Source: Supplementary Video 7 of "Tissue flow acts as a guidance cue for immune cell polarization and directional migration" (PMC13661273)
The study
The authors culture explants of the anterior ventral blood island (aVBI) from Xenopus laevis embryos (dissected at stage 18; ectoderm plus mesoderm). The mesoderm gives rise to embryonic myeloid (EM) cells, the first immune cells of the embryo. They film how EM cells move with and without surrounding ectoderm.

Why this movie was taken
It is a side-by-side comparison of two conditions. Left, labelled 'Intact and uncompressed EM cells': a whole explant with its ectoderm, coverslip not pushed down. Right, labelled 'Chopped and compressed EM cells': explants cut into small pieces to free EM cells, under a gently pressed glass coverslip. For compression, the methods describe a 19-kPa polyacrylamide gel crosslinked with fibronectin. Magenta is the EM cell label (fluorescent dextran), apparently white where brightest; grey is transmitted light. The printed clock runs from 00:00 to 11:00, read as hours:minutes, about 5 min per frame (133 frames). Scale bars 200 µm.

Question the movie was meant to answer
How do the shape, speed and direction of movement of EM cells compare between an intact explant and free cells under artificial compression?

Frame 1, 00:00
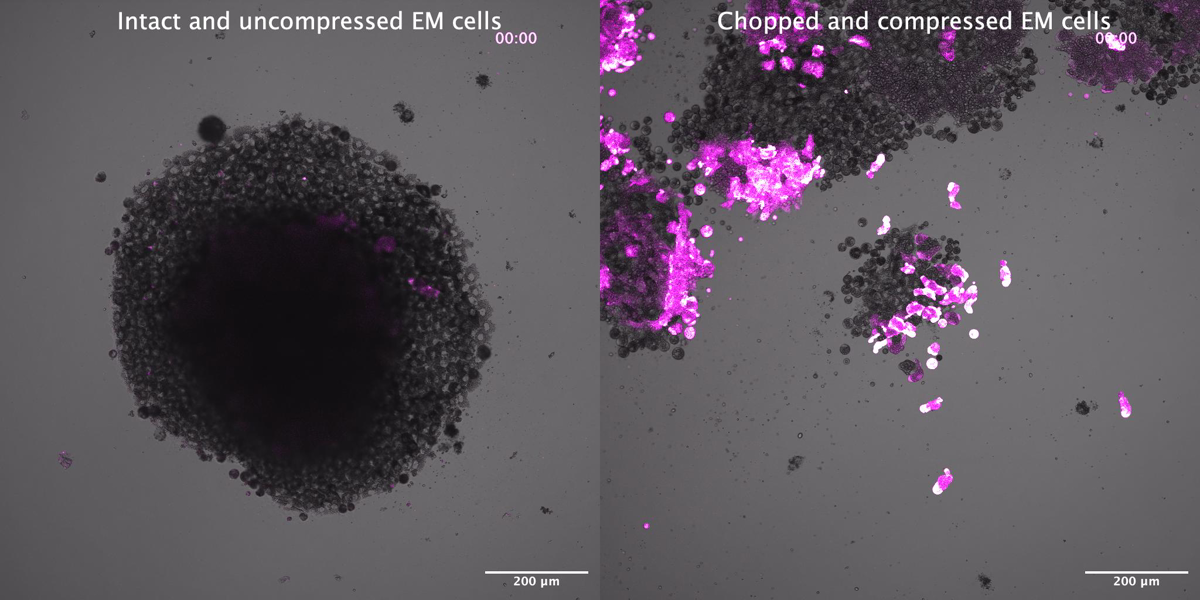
The aVBI explant is a small piece of embryo in which mesoderm, the source of the embryonic myeloid (EM) cells, lies against its covering ectoderm. EM cells are the first immune cells. Work in Xenopus shows that they leave the aVBI and colonise the embryo well before a functional vasculature exists (PMC13607135), so they must move through solid tissue, probably in narrow spaces between layers. The experiment asks whether their motility needs the surrounding ectoderm, or whether mechanical confinement alone can support it: one explant keeps its ectoderm, while freed cells are squeezed under a coverslip.

The intact explant is a compact mass about 740 µm wide, and only a few faint dextran-positive cells show near its dense core. More may be present, because the thick, yolk-filled tissue blocks light.

In the chopped sample, many EM cells are still packed in fragments among unlabelled, round, yolky cells, but several already lie alone on open substrate. Many of these free cells are elongated, roughly 40–50 µm long, often with one brighter end, while a few are round. This suggests that some are already polarised under compression. The bright end is probably yolk-poor cytoplasm, as in a bleb or protrusion, but a single frame cannot show whether it leads or whether the cells are moving.

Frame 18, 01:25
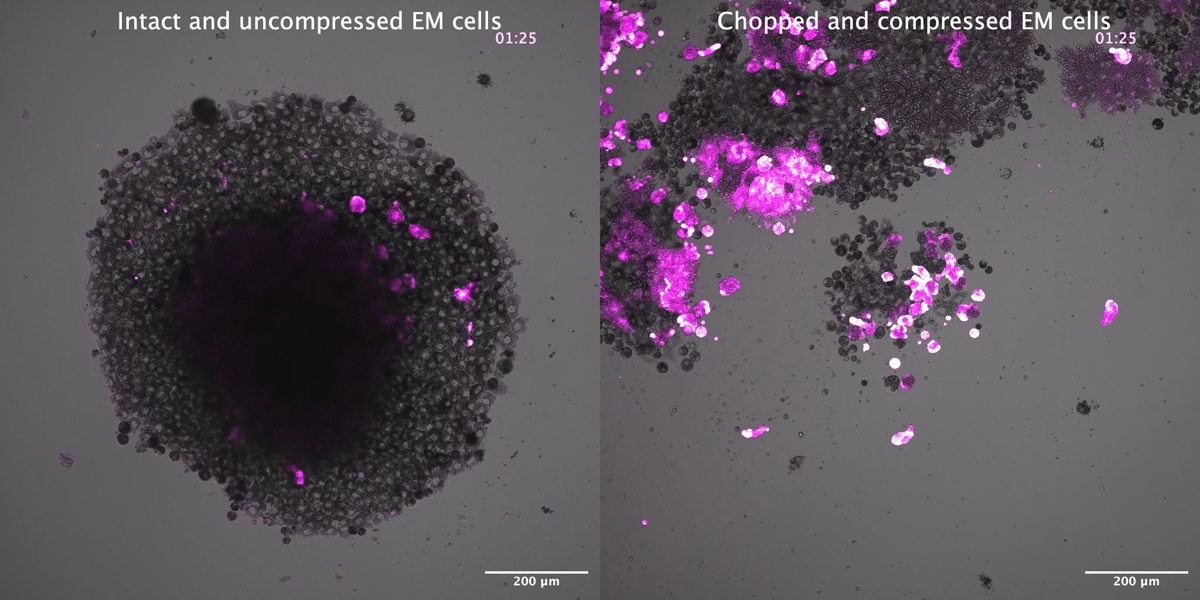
Confinement lets the freed EM cells crawl quickly without ectoderm. Elongated cells on open substrate sustain about 13–18 µm/min from the start, each on its own heading. Their bright, blunt end leads in nearly every step, so each cell carries one dominant front, as expected if squeezing promotes a single protrusion. Zebrafish progenitors confined in the same way move at about 17 µm/min behind a bleb-like front driven by cortical actomyosin (PMC4328143), a mechanism not visible here. Fully round cells beside the small central fragment barely shift for the first hour, so travel goes with a polarised shape. More labelled cells also separate from the fragment at left, but those remain rounded and close to it.

The intact explant instead spreads, probably by adhering to the substrate, from about 740 to 830 µm wide as its rim thins. More EM cells show along the core's flank, through outward movement, thinner tissue, or both. Those visible are mostly compact and move slowly, partly carried by the spreading tissue.

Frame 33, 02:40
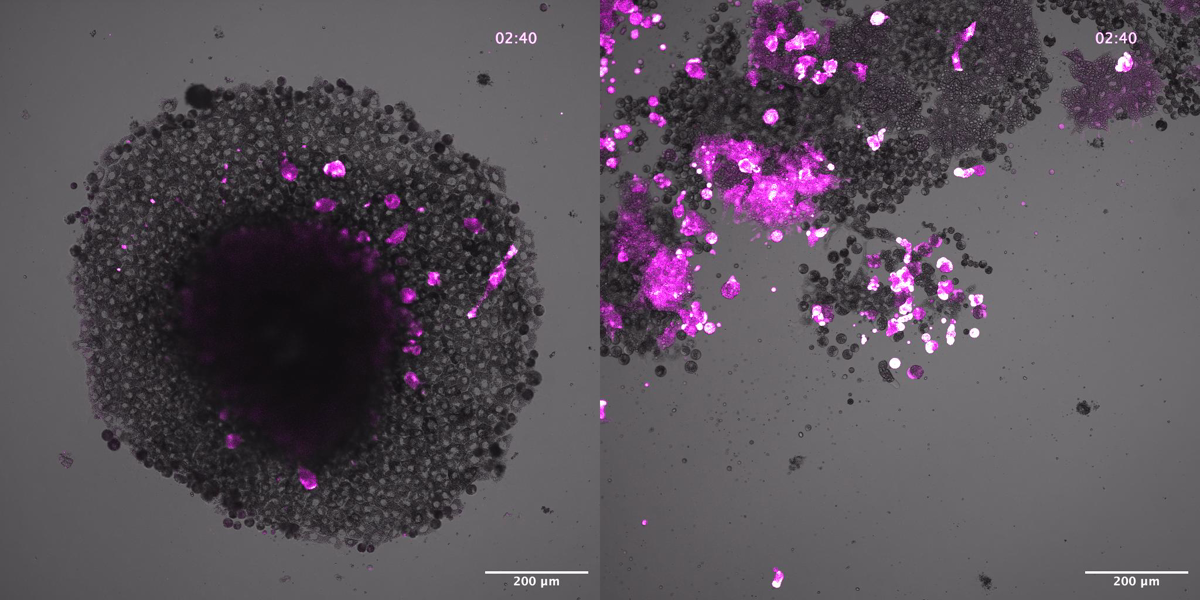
Freed EM cells sustain fast, polarised crawling under compression but share no destination. Two leave along roughly parallel paths, one at about 13 µm/min and the other near 20 µm/min; the faster exits the field, while the slower later turns sharply back. A third returns toward the large fragment, slowing from about 14 to 5 µm/min. A fourth emerges from the edge of the small fragment and holds about 13–17 µm/min while curving. Single travellers that persist and then turn suggest self-sustained polarity rather than a common cue. Yet a mottled round labelled cell and a bright round one scarcely move, so being freed into this chamber is not sufficient; they may be damaged, less compressed or not EM cells.

In the intact explant, spreading continues to about 900 µm and more labelled cells show around the core. One trackable EM cell shifts only about 80 µm in 75 minutes, partly carried by tissue. Near the rim, labelled bodies align into a strand about 150 µm long, either cells in file or one stretched cell, so elongation also occurs here, without comparable travel.

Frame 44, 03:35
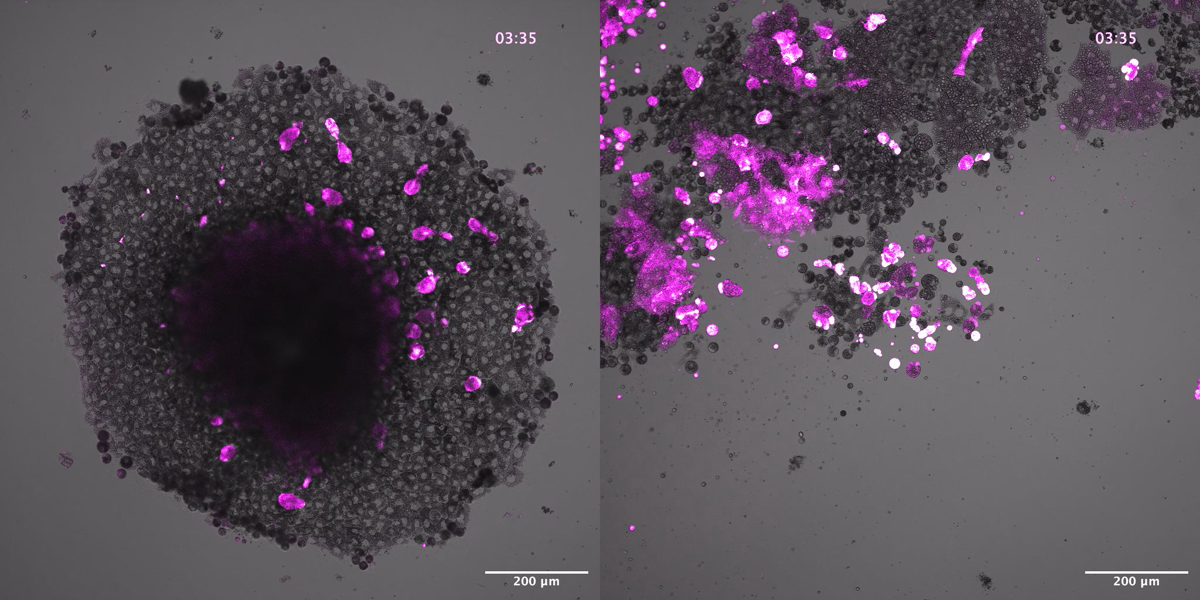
In the intact explant, EM cells now clearly migrate under their own power, though slowly. One leaves the core's flank, elongates toward the rim and travels about 110–130 µm in 55 minutes, outpacing the spreading tissue, which grows only from about 900 to 950 µm across. Another surges about 60 µm outward in 10 minutes, then nearly stalls. The strand near the rim shortens into a compact body by 03:15, favouring one stretched cell retracting its tail, though clustering is possible. Repeated stretching and shortening suggests that these cells squeeze between tissue layers, mainly outward where tracked.

Under compression, one crawler on open substrate holds about 14 µm/min, turns roughly at right angles and exits by 03:15. A second, separate crawler skims the opposite edge of the field from 03:10, so fast cells also move outside the view. The remaining EM cells mostly reshuffle within or beside fragments, perhaps held by cell contacts or uneven squeezing. I called the mottled cell simply round, but it elongates briefly and rounds up again almost in place, so confinement can deform a cell without sustained travel; the bright round cell stays inert.

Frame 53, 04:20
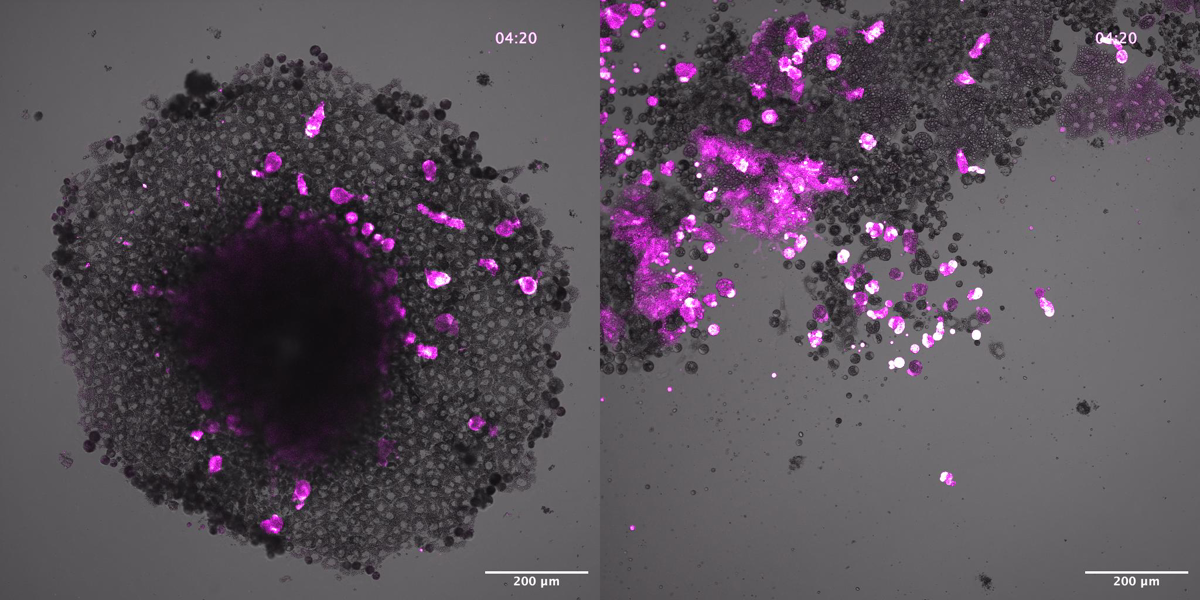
Free EM cells under compression cover far more ground than those in intact tissue. The crawler that had skimmed the field's edge enters open substrate and travels about 600 µm in 45 minutes (9–16 µm/min). It zigzags but keeps a broadly constant heading, with no cell or tissue to follow, which favours persistent internal polarity. Confinement does not fix the pace: an elongated cell leaving the small fragment manages only about 2–7 µm/min as it pulls away and then curves, perhaps because cell contacts or weaker compression hold it back. Most labelled cells within that fragment merely reshuffle.

The intact explant reaches roughly 1 mm across. Its EM cells remodel more than they travel: one near the rim stretches to about 100 µm by 04:05, then recompacts by 04:20, shifting only some 60 µm along the margin. Another briefly forks and then re-elongates, probably testing gaps between tissue layers. A third moves inward, dims and then heads back out, which weakens my earlier "mainly outward" reading.

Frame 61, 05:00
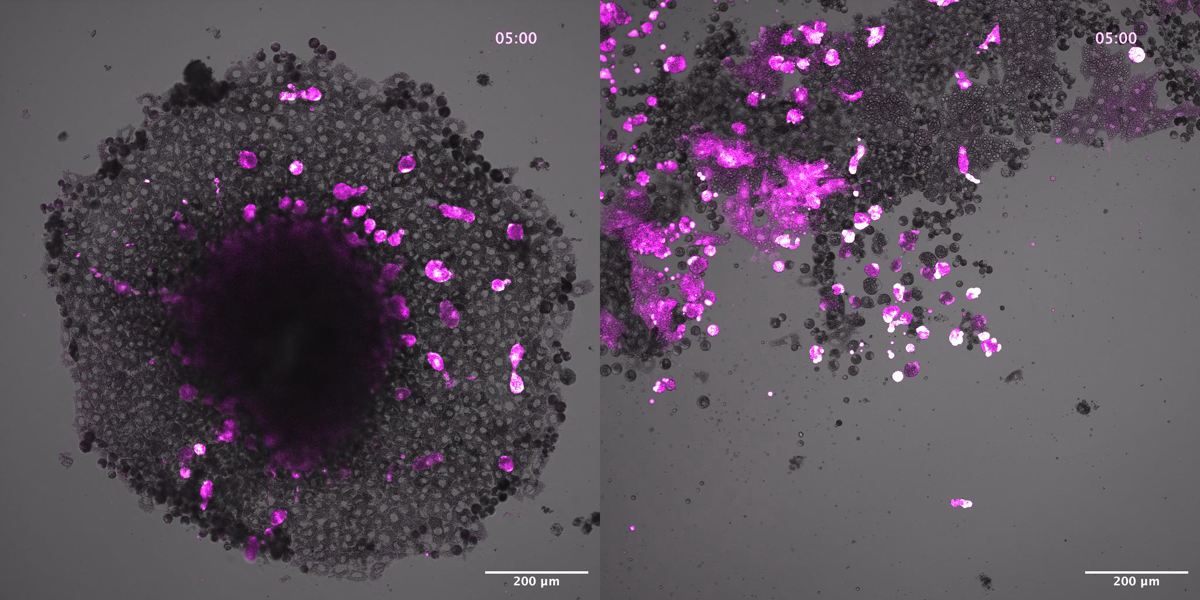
Compressed EM cells keep crawling without ectoderm, but this interval shows their direction is not fixed. The lone crawler covers roughly 400 µm at about 6–14 µm/min, yet it reverses and loops to end only about 50 µm from where it began. This revises my "broadly constant heading": its polarity lasts tens of minutes, then re-forms elsewhere, probably through new protrusions. The slower cell turns back to the small fragment, travelling about 140 µm at 3–4 µm/min. Another EM cell squeezes out of the left fragment, stretches a thin neck behind it, then compacts and stalls nearby.

Spreading of the intact explant slows slightly, reaching about 1 mm. One EM cell near its rim elongates to beyond 100 µm, becomes dumbbell-shaped and shifts about 160 µm along the margin, averaging about 4 µm/min. It is probably passing through a tight gap, though two cells in file are possible. Another rim cell rounds, moves outward, then stretches along the margin, so the tissue edge may redirect these cells.

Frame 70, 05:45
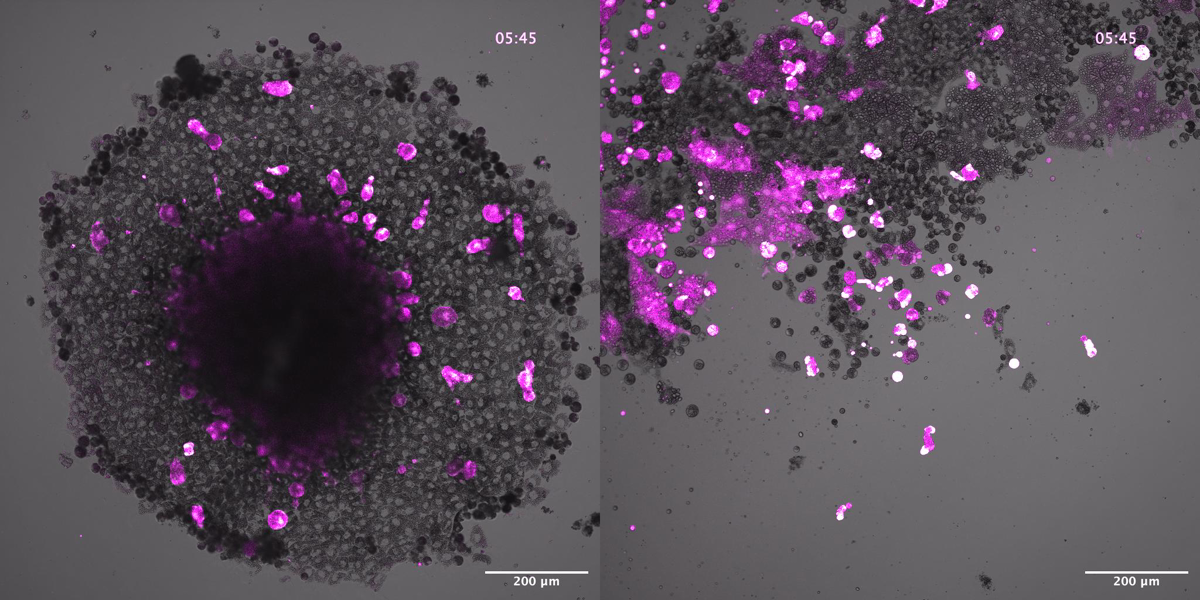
Compressed EM cells now leave the small fragment and crawl over open substrate. One holds about 12 µm/min from 05:30 as it moves away. Another slows to about 2 µm/min, then resumes at about 9 µm/min, so escape from neighbours seems intermittent. The original lone crawler reverses after 05:10 and covers nearly 500 µm at 5–15 µm/min. The three follow different paths, again suggesting individually generated polarity. Compression may also carry a cost: the stalled EM cell outside the left fragment loses its dextran within about 10 minutes after 05:25, leaving a granular remnant. It probably lysed, though compression may not be the cause.

The intact explant keeps spreading, and its EM cells keep reshaping. The dumbbell cell advances roughly 90 µm along the margin by 05:20, doubles back, gathers into one body by 05:40 and re-elongates, favouring one cell over two in file. Another extends several branches, then settles on one axis, shifting only about 90 µm in 45 minutes. It probably tests several gaps before committing.

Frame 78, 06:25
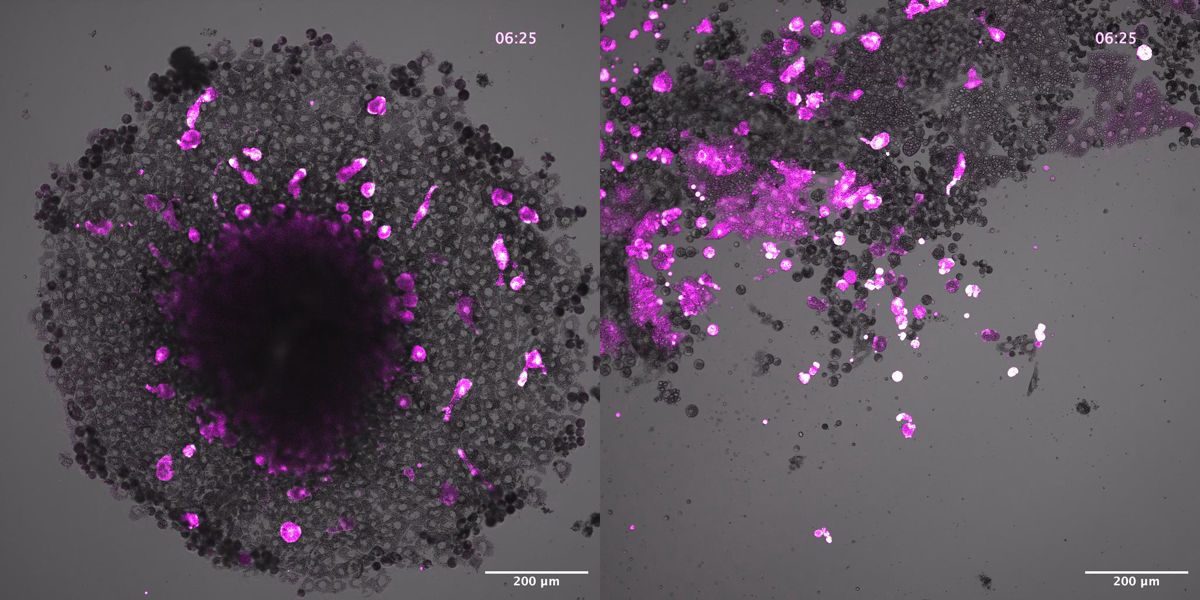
Travel becomes intermittent for the freed EM cells: the three on open substrate pause while still confined, and for now the gap between conditions narrows. One turns back at about 9–13 µm/min until 06:00, reaches the small group of unlabelled cells beside an inert round cell, and stays there, perhaps held by contact. The most distant crawls about 150 µm, reverses at roughly 12 µm/min, then changes shape almost in place after 06:10. The third averages about 3 µm/min. Reversal followed by stalling suggests that polarity collapses and must re-form, though fatigue is possible. At the large fragment's edge another EM cell stretches to about 80 µm without travelling, so elongation alone does not mean migration.

In the intact explant, which spreads on to about 1.07 mm, one EM cell elongates, runs outward at 4–10 µm/min, then rounds and stops by 06:20. Another briefly branches to about 100 µm, retracts, then moves along the margin at about 6 µm/min. My contrast of far-travelling free cells with mostly reshaping intact cells is therefore too sharp: bursts here approach free-cell speeds.

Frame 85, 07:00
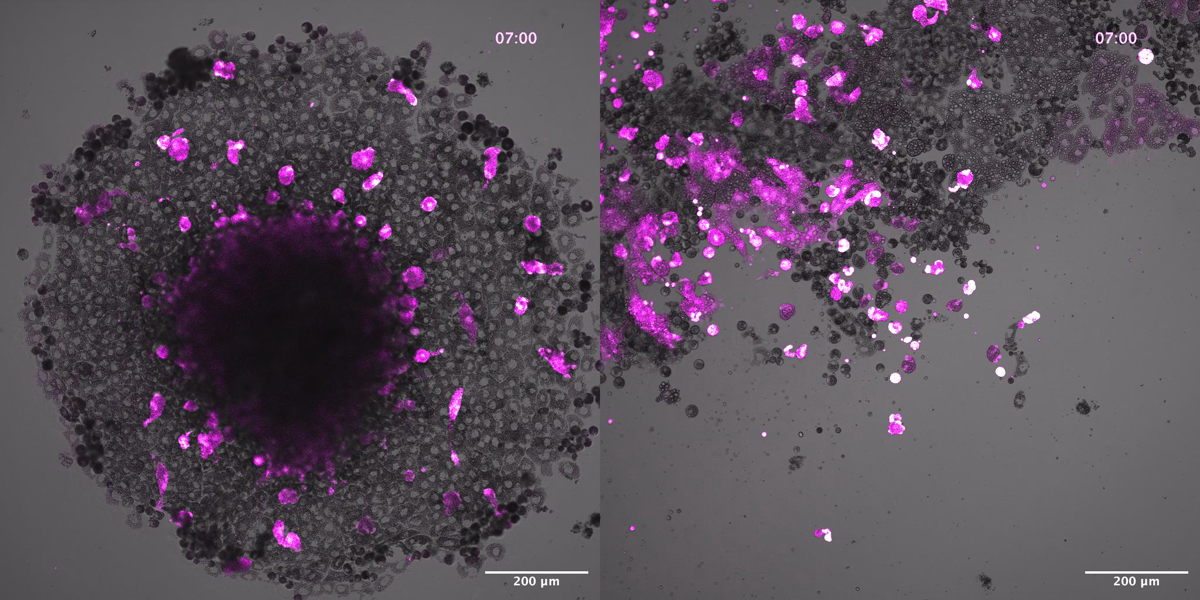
Among the freed EM cells, shape change and travel are now largely uncoupled. The most distant crawler keeps remodelling its two lobes but makes no net progress in 35 minutes, and another shifts only about 20 µm. The one beside the unlabelled group remains there, and the stretched cell at the large fragment's edge compacts almost in place. Their contractile machinery probably still works, but no front stays dominant; reduced effective compression or declining health could also explain this. Within the fragments, a labelled sheet opens a gap, perhaps through contraction or weakening adhesion.

In the intact explant, several EM cells travel further, about 55–70 µm outward or along the margin (roughly 2 µm/min), temporarily reversing the usual ranking. Shapes cycle both ways: a round cell near the rim becomes lobed and elongated, while a thin cell near the core reaches about 100 µm, then rounds up. Two neighbours touch from about 06:30 to 06:40, then separate, and one stretches toward the rim. Mutual repulsion is possible, but one encounter cannot establish it.

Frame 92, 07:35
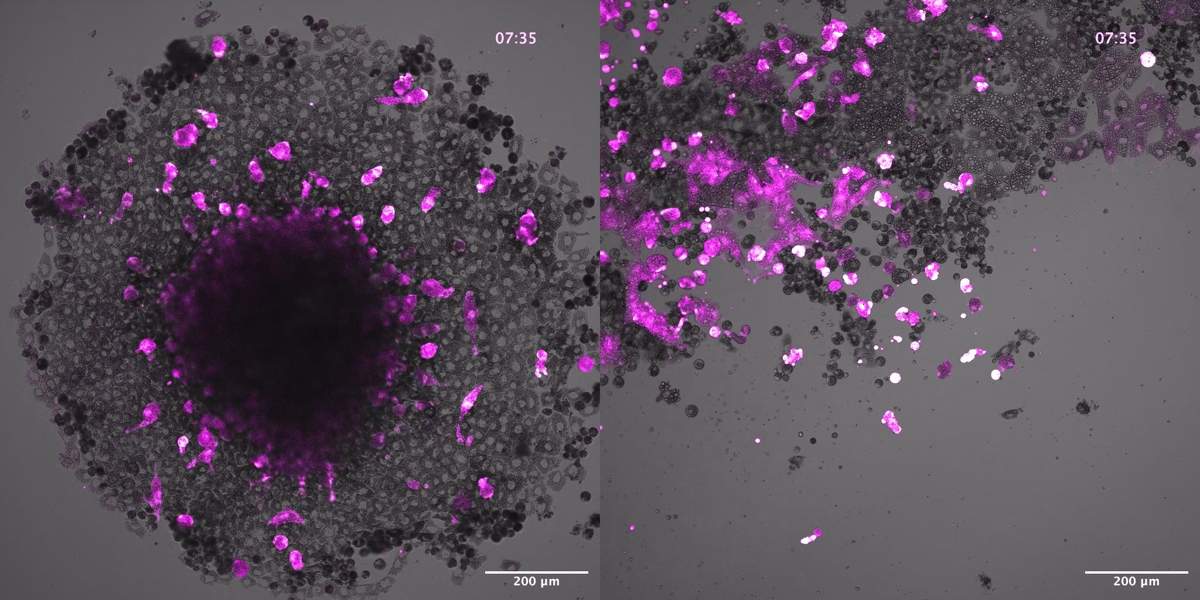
EM cells in the intact explant now show the more productive migration, with brief elongation accompanying travel. One stretches outward from near the core, advances roughly 95 µm between 07:10 and 07:25 (about 6 µm/min), and reaches a neighbour near the rim. They are still together at 07:35, so prompt mutual repulsion, which I raised earlier, is not general. Another moves about 105 µm obliquely toward the margin in 20 minutes, while one ahead elongates, moves about 60 µm outward and rounds up at the rim. A fourth stretches to about 150 µm, possibly including a second cell, then shortens.

Under compression, the distant pair only change shape in place, as does a labelled cell beside the small fragment. The cell held by the unlabelled group breaks away after 07:05, crawling back toward that fragment at roughly 7 µm/min before slowing. Its arrest was reversible, so irreversible damage is unlikely for that cell. The labelled sheet's gap widens between strands, suggesting continued contraction or adhesion loss.

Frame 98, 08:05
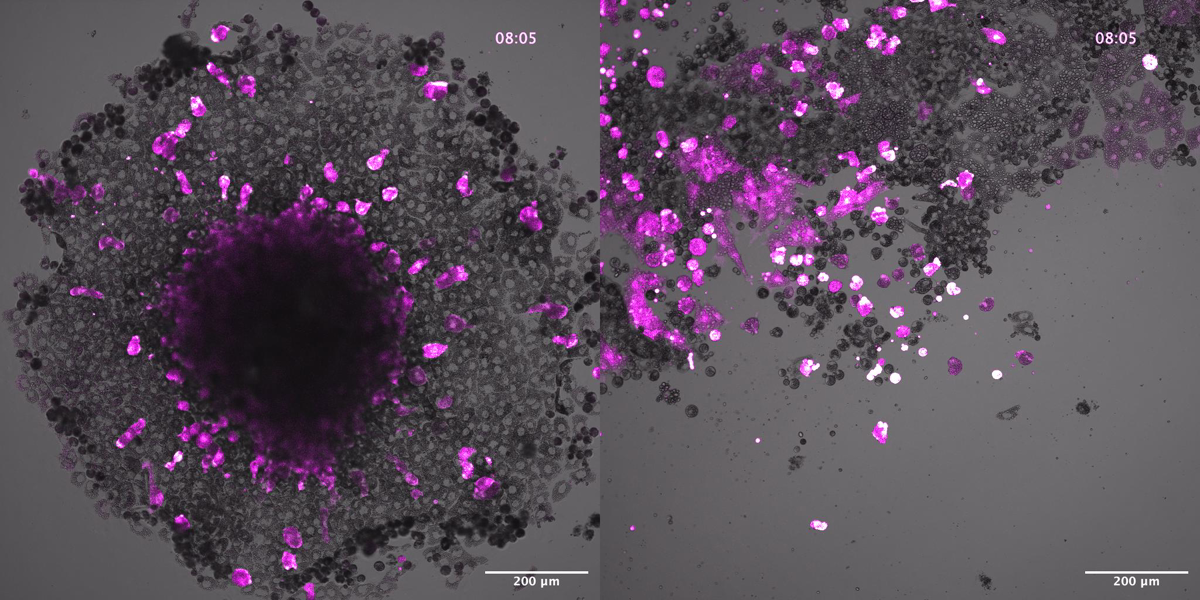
A few EM cells in the intact explant now briefly approach the slower free-cell speeds, although most still creep at about 1 µm/min. Two leave the core's flank along nearly parallel outward paths, and each ends roughly 140–215 µm away after 30 minutes (about 5–7 µm/min). The rear one bursts forward at about 12–13 µm/min after 07:50, catches its partner at 07:55, then both separate and nearly stop. Brief contact may have helped part them, but their pause is not clear repulsion. A long cell lying parallel to the core turns outward and plausibly travels about 150 µm, while one near the rim retracts its tail with little travel. Elongation thus accompanies bursts but does not guarantee them, probably because tissue gaps and polarity change from moment to moment.

Under compression, the two isolated cells shift only about 25–35 µm while reshaping. The cell that broke away reaches the small fragment and can no longer be followed individually. In the labelled sheet, one border of the gap gives way, leaving a thin strand and more rounded cells nearby, which favours continued contraction or adhesion loss.

